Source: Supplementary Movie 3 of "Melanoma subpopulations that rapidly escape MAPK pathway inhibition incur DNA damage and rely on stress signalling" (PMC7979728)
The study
The authors film cultured BRAF-V600E melanoma cells for several days and track individual cells before and during treatment with the BRAF inhibitor dabrafenib, alone or with other inhibitors, to follow their cell-cycle behaviour.

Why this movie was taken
It compares single-drug and combined treatment in the A375 human melanoma line. Cells express DHB-mCherry (greyscale), a CDK2 activity sensor read as the cytoplasmic-to-nuclear signal ratio: mostly nuclear means low CDK2 activity, mostly cytoplasmic means high. Four panels: A, untreated; B, 1 µM dabrafenib; C, 10 nM trametinib (MEK1/2 inhibitor); D, both drugs at these doses. Widefield, 10x objective, one frame every 15 min. The printed clock runs from -17.75 h to 96.00 h; drug is added at about 0 h, marked by a flash, and half the medium is exchanged to refresh drug at 48 h, with a pause in imaging each time. No scale bar.

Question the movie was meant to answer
Do CDK2 activity and division in individual cells change after drug addition, when, and does this differ between the four conditions?

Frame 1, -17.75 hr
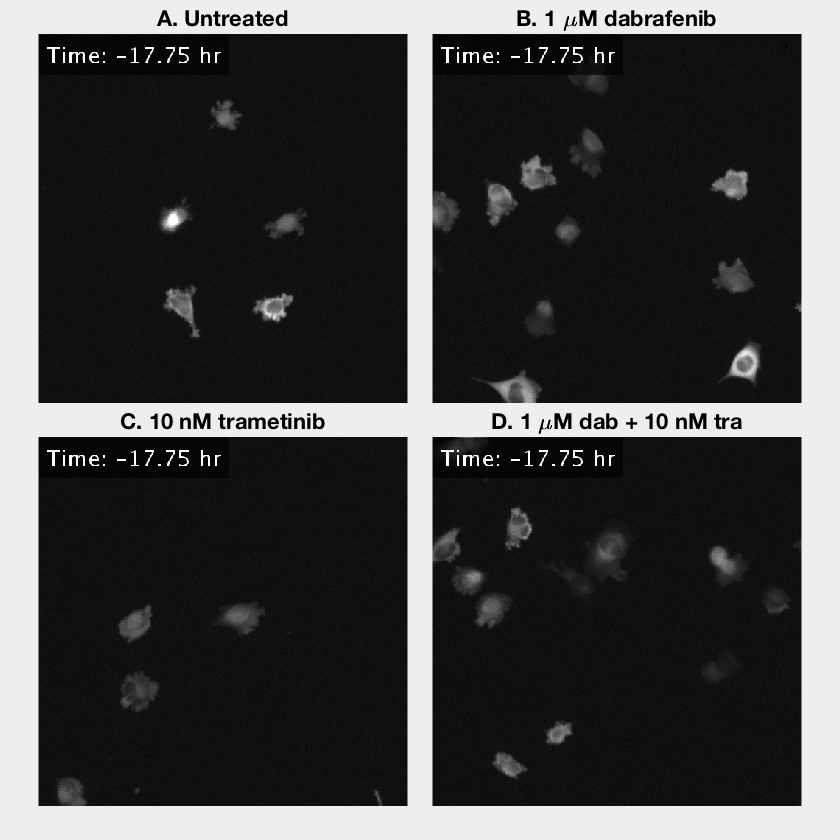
These A375 melanoma cells carry BRAF-V600E, a kinase that signals without a growth-factor cue. From other work, it drives MEK and then ERK, which induces cyclin D; CDK4/6 then helps inactivate Rb, E2F switches on cyclins E and A, and CDK2 activity climbs through S phase and G2 until mitosis. The DHB-mCherry sensor follows the last part of this chain: phosphorylation by CDK2 exposes its export signal and masks its import signal, so it leaves the nucleus. Dabrafenib will block mutant BRAF and trametinib will block MEK one step below, testing whether cutting the pathway at one or both points stops each cell from cycling.

No drug is present yet, so all four panels are baseline populations, and the cells are at mixed cell-cycle stages. A cell low in the field destined for dabrafenib has a dark nucleus inside bright cytoplasm, meaning high CDK2 activity and probably S or G2. Others, including several in that field, keep the sensor concentrated in the nucleus, as expected in G1 or a pause after mitosis. Many show intermediate ratios. Overall brightness reports sensor amount and cell thickness, not CDK2 activity. The cells are sparse, with lobed, ruffled edges that suggest active spreading and migration.

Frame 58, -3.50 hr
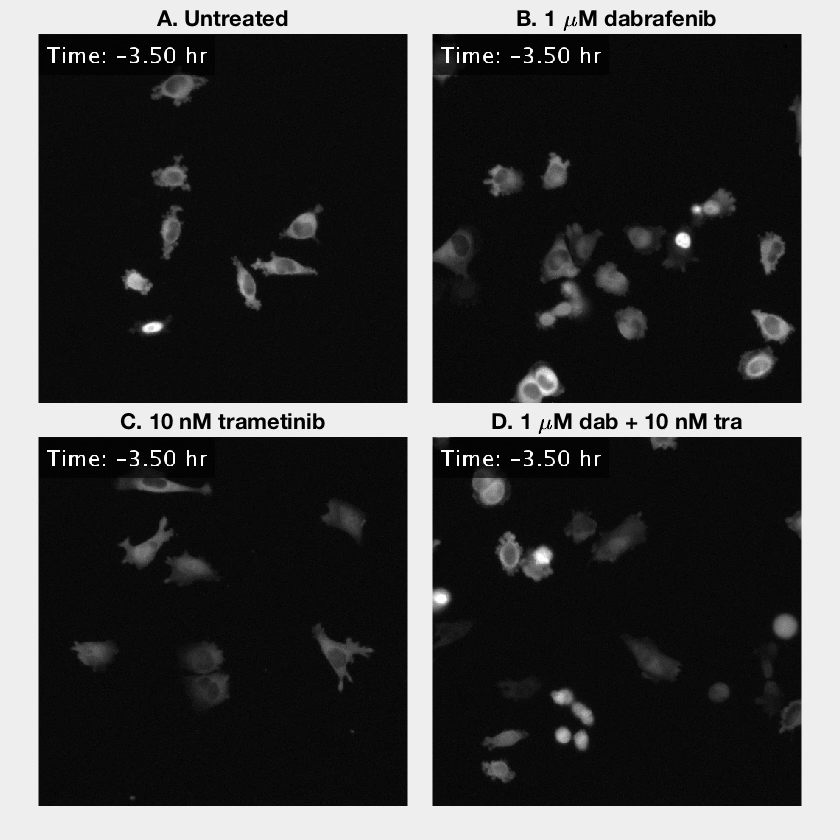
The untreated-state cells are cycling quickly: they finish mitosis, and many daughters appear to commit straight to another round, as expected when BRAF-V600E keeps ERK active. The high-CDK2 cell in the future dabrafenib field rounded up within 2.5 h and split into two, so it was probably in G2. Its daughters flattened, and by -5.75 h, under 10 h after division, both had darker nuclei than cytoplasm. CDK2 is therefore rising again, probably because cyclin E and later cyclin A are accumulating. A second pair lower in that field follows the same course.

Rounded cells and new pairs appear in all four panels; in the future combination field, a tight group of four small, bright cells is probably two sister pairs. Rounding concentrates the sensor and mitosis dissolves the nuclear boundary, so their brightness is not CDK2 activity. The untreated field has grown from five cells to eight, although cells migrate across field edges too. This is the proliferating baseline the drugs must interrupt.

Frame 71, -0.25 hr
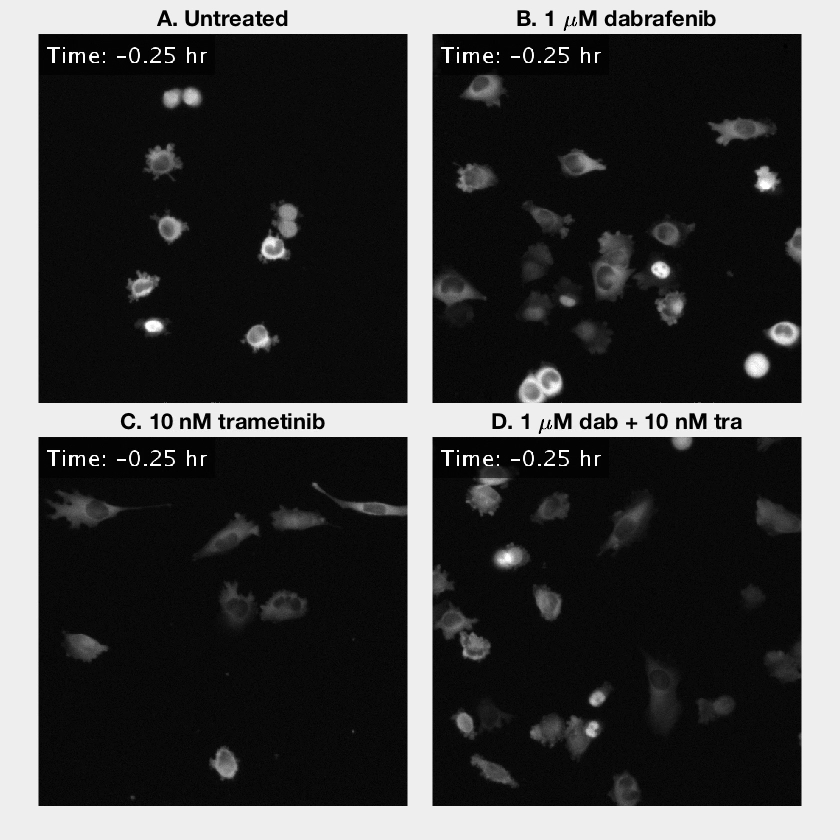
On the eve of drug addition, the cells are still carrying high CDK2 activity through to mitosis, so the pathway remains unblocked. Two untreated cells with dark nuclei inside brighter cytoplasm rounded up and split, each going from round to two daughters within about 0.5 h, which takes the field from eight cells to ten. A third is rounding beside one new pair. In the future dabrafenib field, a high-CDK2 cell first rounded with its nucleus still excluding sensor, then became uniform as the nuclear boundary probably broke down, marking mitotic entry.

Not every cell is cycling at this pace. A spread cell in that field keeps sensor concentrated in its nucleus throughout, consistent with G1 or a pause. Within the former group of four in the future combination field, some cells flatten while compact, bright nuclear signals persist nearby, suggesting CDK2 timing differs among recent daughters. The trametinib field shows migration but no clear division. Drug will therefore meet cells on both sides of CDK2 commitment, and those already in S or G2 may still finish dividing.

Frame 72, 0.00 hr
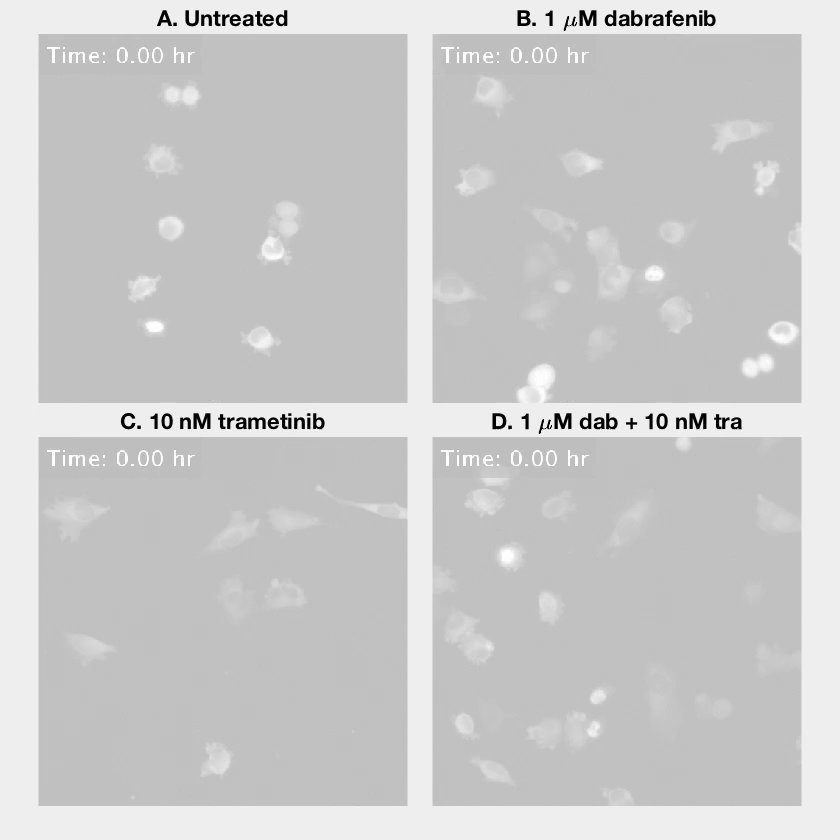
The cells already committed to mitosis carry on through it as the drugs arrive. In the dabrafenib field, the round, uniform cell has split into two touching daughters, confirming the mitotic entry inferred earlier. One of the paired high-CDK2 cells near the lower edge has lost its dark nucleus and looks uniformly bright, so its nuclear envelope has probably just broken down. An untreated high-CDK2 cell has pulled in its ruffles and rounded with its nucleus still dark, probably approaching mitosis.

By this stage CDK1 and the mitotic machinery run the cycle, so these divisions do not need continuing ERK signalling and do not show that the drugs have failed. In the trametinib field, one cell has retracted its long tail, which fits ordinary migration. The drug-addition flash lowers contrast, so the paler nuclei across the fields are not evidence that CDK2 has fallen. Inhibition may be starting, but no response is visible yet.

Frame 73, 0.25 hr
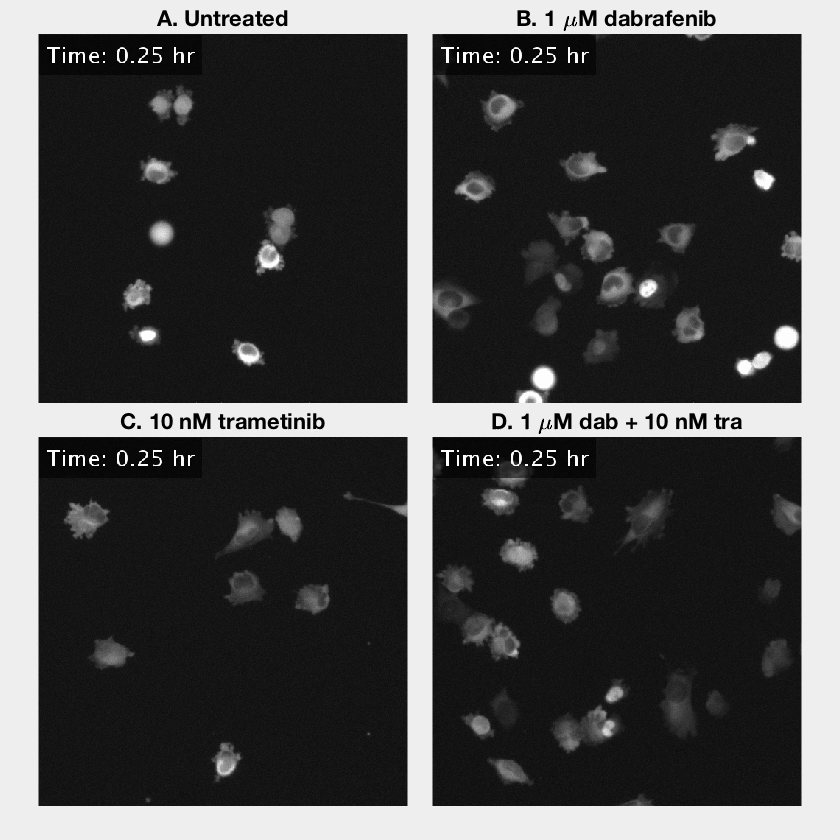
The drugs have had no visible effect on the cell cycle yet: cells past the commitment point are still entering mitosis. The untreated cell that had rounded with a dark nucleus is now a smooth, uniform sphere, so its nuclear envelope has probably broken down. In the dabrafenib field, a high-CDK2 cell beside the new daughter pair makes the same switch, while one at the lower edge still excludes sensor from its nucleus. With contrast restored, many dabrafenib-field nuclei remain darker than their cytoplasm, so CDK2 has not collapsed. Cyclin A and cyclin B already made can probably sustain these cells even if ERK is falling.

Several cells in the drug fields, most clearly with trametinib, have pulled in their extensions and look compact and spiky. An untreated cell does so too, so medium handling or cooling during the pause is a likelier cause than MAPK inhibition. That disturbance may also have contributed to the tail retraction I called ordinary migration.

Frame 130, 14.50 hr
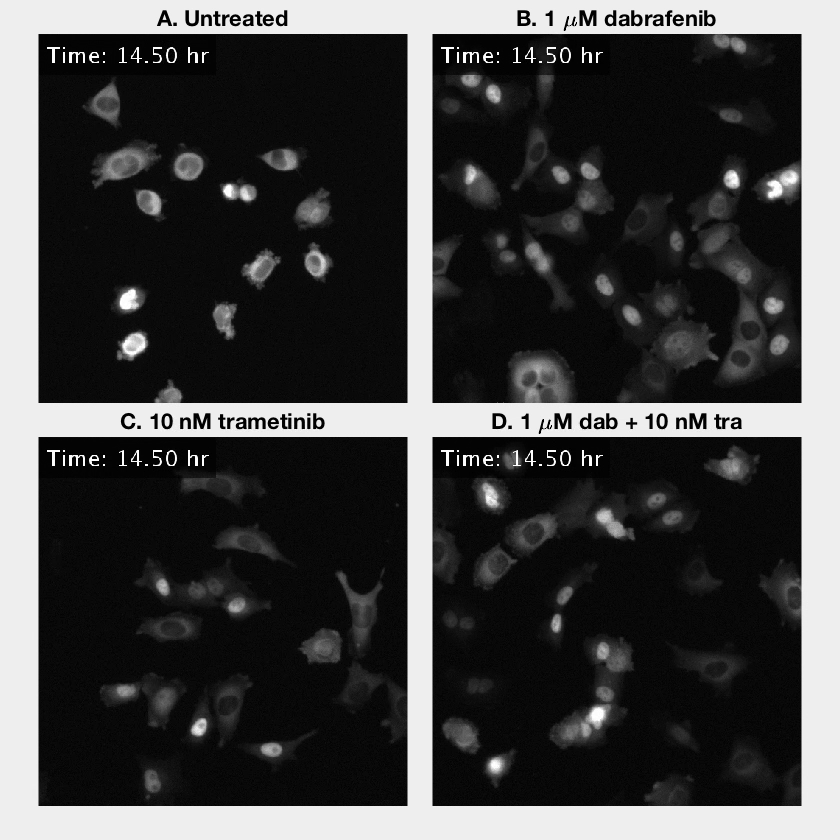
With MAPK signalling cut, drugged cells complete the divisions they had already committed to, but many daughters now stay at low CDK2. Mitoses continue in all three drug fields over this interval. One dabrafenib cell that rounded by 2.75 h gave two daughters that still hold the sensor in their nuclei at 14.5 h, whereas pre-drug daughters had re-exported it within 10 h. Similar bright nuclei mark recent sister pairs under trametinib and the combination. Falling cyclin D, with Rb active again and perhaps p27 rising, probably stops them from restarting.

Untreated cells keep dividing, and many have again emptied their nuclei of sensor. Some drugged cells do too, so no clear difference between the treatments is visible yet. A large dabrafenib cell with several dark nuclei probably failed cytokinesis; its CDK2 remains or has become high.

The drugged cells have re-spread, many flatter than untreated ones, which supports handling as the cause of the brief retraction and suggests MAPK inhibition promotes flattening.

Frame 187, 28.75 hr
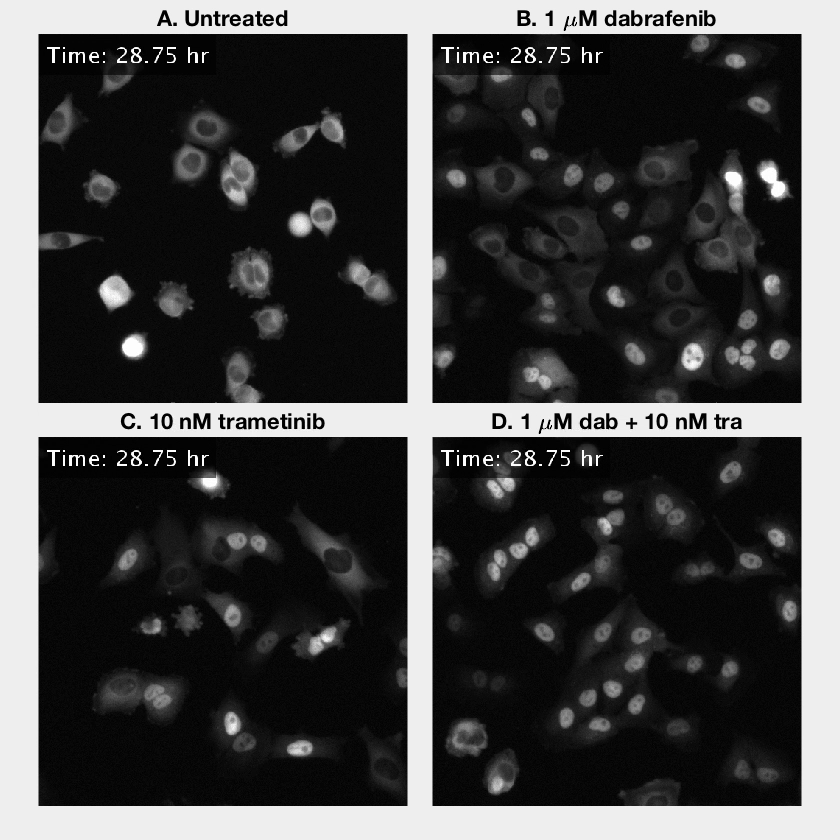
Blocking both BRAF and MEK now holds nearly every cell at low CDK2, while either drug alone leaves some cells active, so the treatments have diverged. In the combination field, two high-CDK2 neighbours divided by about 21.75 h. Their four daughters still hold the sensor in their nuclei at 28.75 h, as do almost all others.

Under dabrafenib, quiescent-looking cells lie beside about ten with dark nuclei, more than at 14.5 h. Some stayed high throughout and are late to divide. At least two others went from nuclear sensor at about 15 h (nuclear-to-cytoplasmic ratio near 1.4) to dark nuclei by 28.75 h (0.5 to 0.7), so CDK2 has risen under drug. Loss of ERK's negative feedback may let receptors reactivate RAS and drug-resistant RAF dimers, a route MEK inhibition would blunt. Trametinib alone leaves a few high-CDK2 cells.

In the large multinucleate dabrafenib cell, the nuclei have refilled with sensor, so its CDK2 has fallen. Untreated cells keep cycling: the pair newly divided at 14.5 h had dark nuclei within about 10 h. Another sphere pinches into two at 22.25 h; its daughters stay pressed together and look like one binucleate cell at 28.75 h.

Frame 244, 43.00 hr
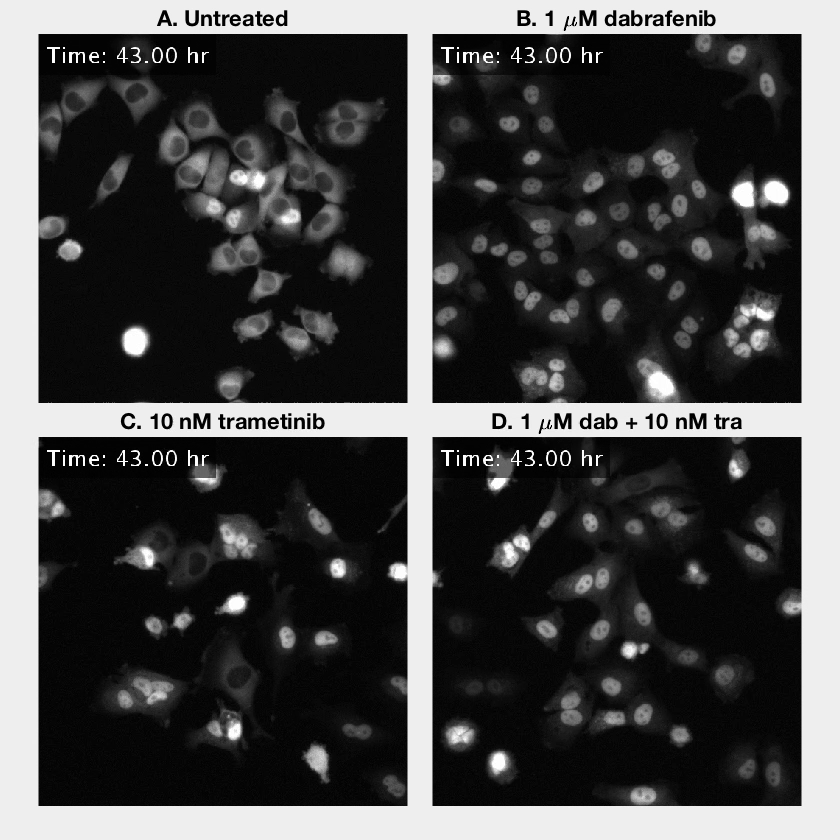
Dabrafenib-treated cells have now largely shut CDK2 down as well, by dividing and then stopping. About ten had dark nuclei at 28.75 h; several kept them past 35 h, and cells there round and split between about 31 and 41 h. By 43 h almost every nucleus holds sensor and many lie in pairs. Because some of these mothers had raised CDK2 under drug, adaptive signalling probably carried them through one round but has not yet restarted their daughters.

Trametinib-treated cells follow the same rule: a large high-CDK2 cell is a sphere at 31 h, two cells by 33.25 h, and its daughters have nuclear sensor. A few neighbours remain high-CDK2, while the combination field stays almost uniformly low. Compact or fragmented cells in both fields suggest some death.

Untreated cells proliferate into a crowded cluster, mostly with high CDK2, and the overlapping sisters from the 22.25 h division spread apart by about 34 h. One untreated sphere has stayed round since about 22 h, some 21 h so far, too long for normal mitosis.

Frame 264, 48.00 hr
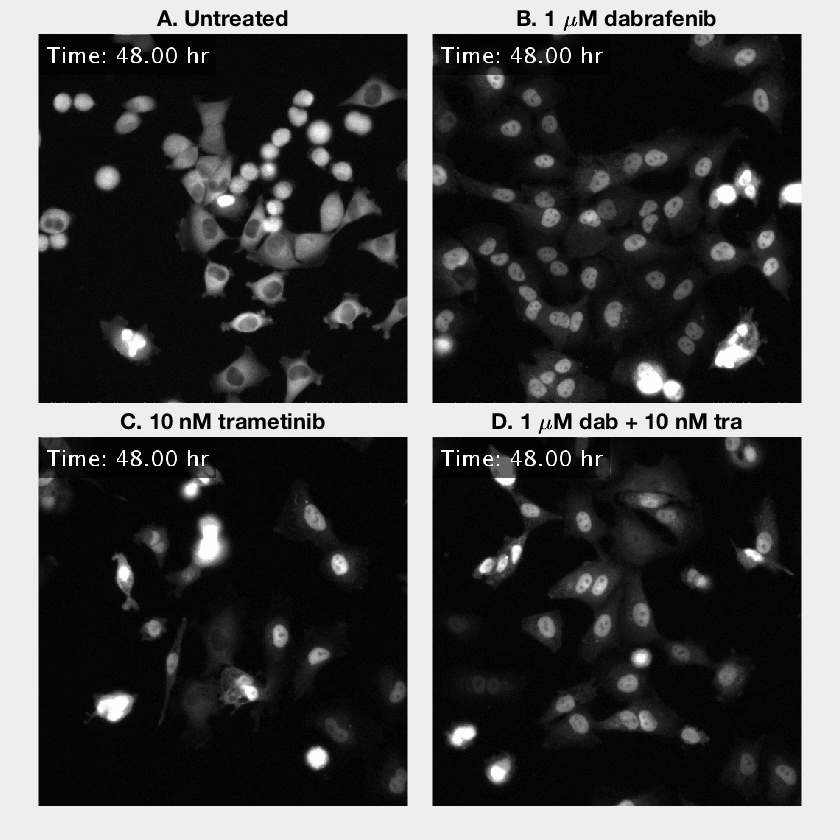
Uninhibited BRAF-ERK signalling is carrying the untreated cells from high CDK2 into a burst of division: most had dark nuclei at 43 h, and from about 44.75 h many round up and split, leaving numerous small, uniformly bright spheres and pairs by 48 h. They probably divide close together because many descend from a few founders and inherited similar cycle timing.

The long-rounded untreated cell elongates by 44.5 h, after about 22 h as a sphere, then re-spreads with several bright bodies, probably multiple nuclei. It was therefore probably held in mitosis by the spindle checkpoint and left without a normal division.

Trametinib's remaining high-CDK2 cells also reach mitosis: the large one is rounded at 43.75 h and becomes two cells by 44.5 h, which flatten into dim daughters, while another rounds by 46.25 h and probably divides. Whether these daughters re-enter the cycle is unclear. Dabrafenib cells mostly keep sensor in their nuclei, as do combination cells, although one spread combination cell has gained a dark nucleus by about 46 h, a first exception to its low-CDK2 state.

Multinucleate cells under dabrafenib and trametinib contract into dense clumps, perhaps dying, although mitotic rounding is possible.

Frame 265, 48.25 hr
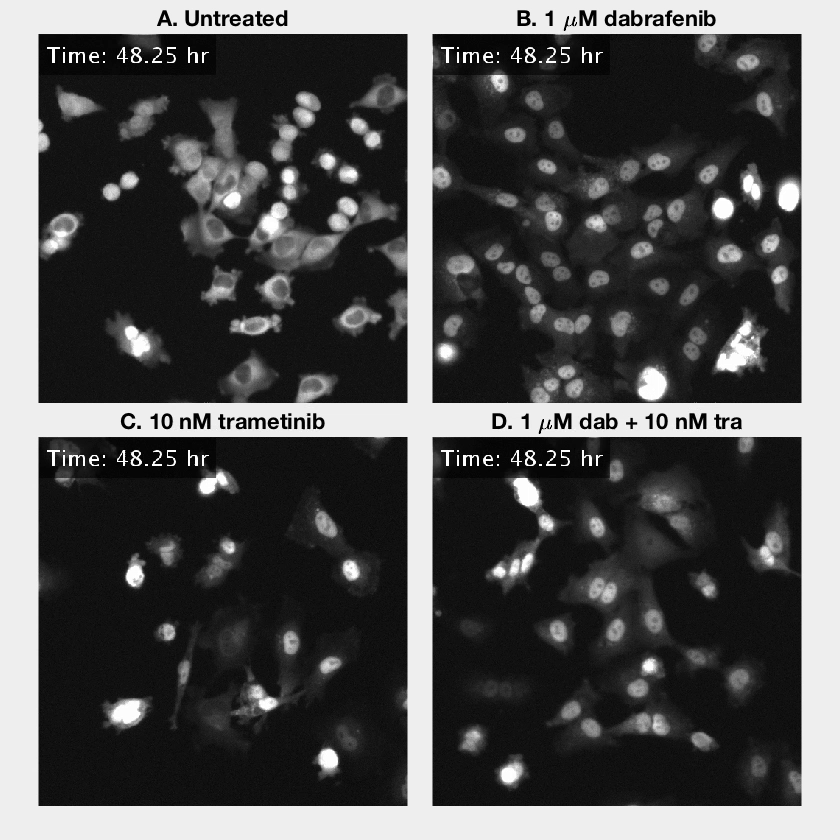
The medium refresh disturbs how cells hold their substrate but leaves their cell-cycle state unchanged. Dabrafenib and combination cells still keep sensor in their nuclei, as do most spread trametinib cells, so 48 h-old arrest is not visibly altered at once by fresh drug.

Untreated cells continue their mitotic burst: an isolated sphere has become two daughters, and a neighbouring rounded cell has also resolved into a pair. Their mitotic machinery runs through the exchange.

Several untreated interphase cells contract into spiky shapes, and compact cells also appear in the trametinib and combination fields. This repeats the response at 0.25 h, strengthening the case for handling rather than pathway inhibition.

A very bright double body under trametinib disappears, as does a small sphere under dabrafenib; both probably detached, since rounded or dying cells hold on weakly. These losses need not be new deaths. The dense multinucleate cells under both single drugs remain irregular and fragmented, favouring degeneration over mitosis.

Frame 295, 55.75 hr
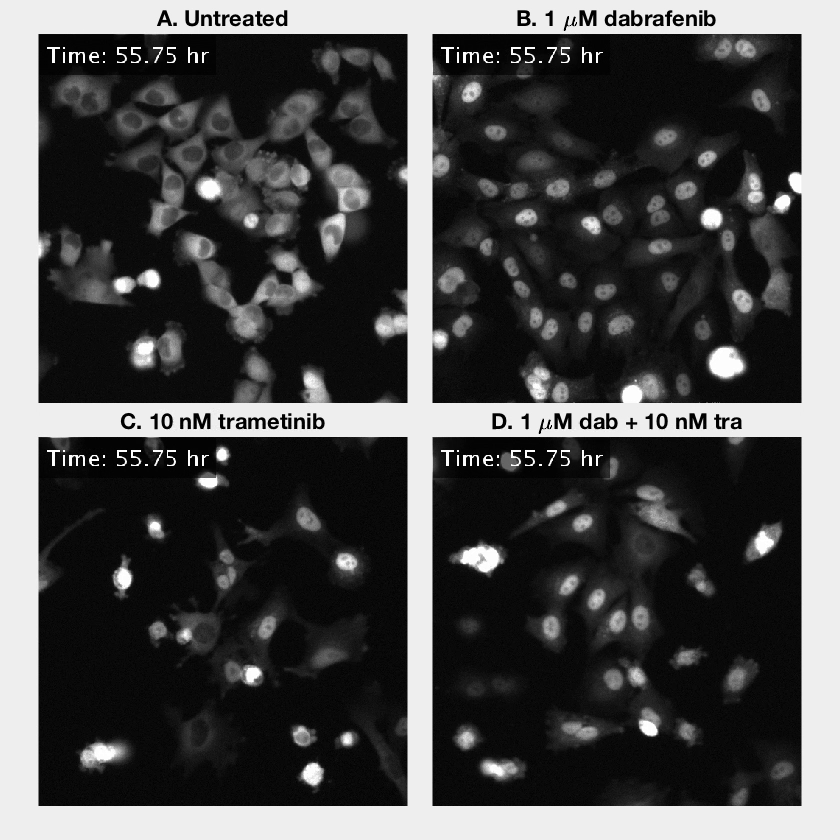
With ERK signalling intact, the untreated daughters go straight from one division into the next cycle. Pairs round at 48.25 h flatten, and by 53.25 h many have nuclei darker than their cytoplasm, so CDK2 rises within roughly 5 to 8 h of mitosis. Neighbours that lagged behind are still rounding and splitting.

Under trametinib, the two flat, dim daughters of the large cell that divided at about 44.5 h re-enter the cycle just as promptly. Both show dark nuclei from about 50.75 to 52.5 h, 6 to 8 h after mitosis, and keep them at 55.75 h. These cells have therefore recommitted despite MEK inhibition, perhaps through residual ERK activity. In the combination field, a second large, faint cell develops a dark nucleus, a rare exception among low-CDK2 cells. Most dabrafenib cells keep sensor in their nuclei, but a few dim ones lose that contrast, possibly an early CDK2 rise.

The dense dabrafenib cell I judged degenerating smooths into a sphere by 52 h and stays round, so a prolonged, abnormal mitosis is again possible. Bright bodies in the combination field merge into a dense clump, probably dying.

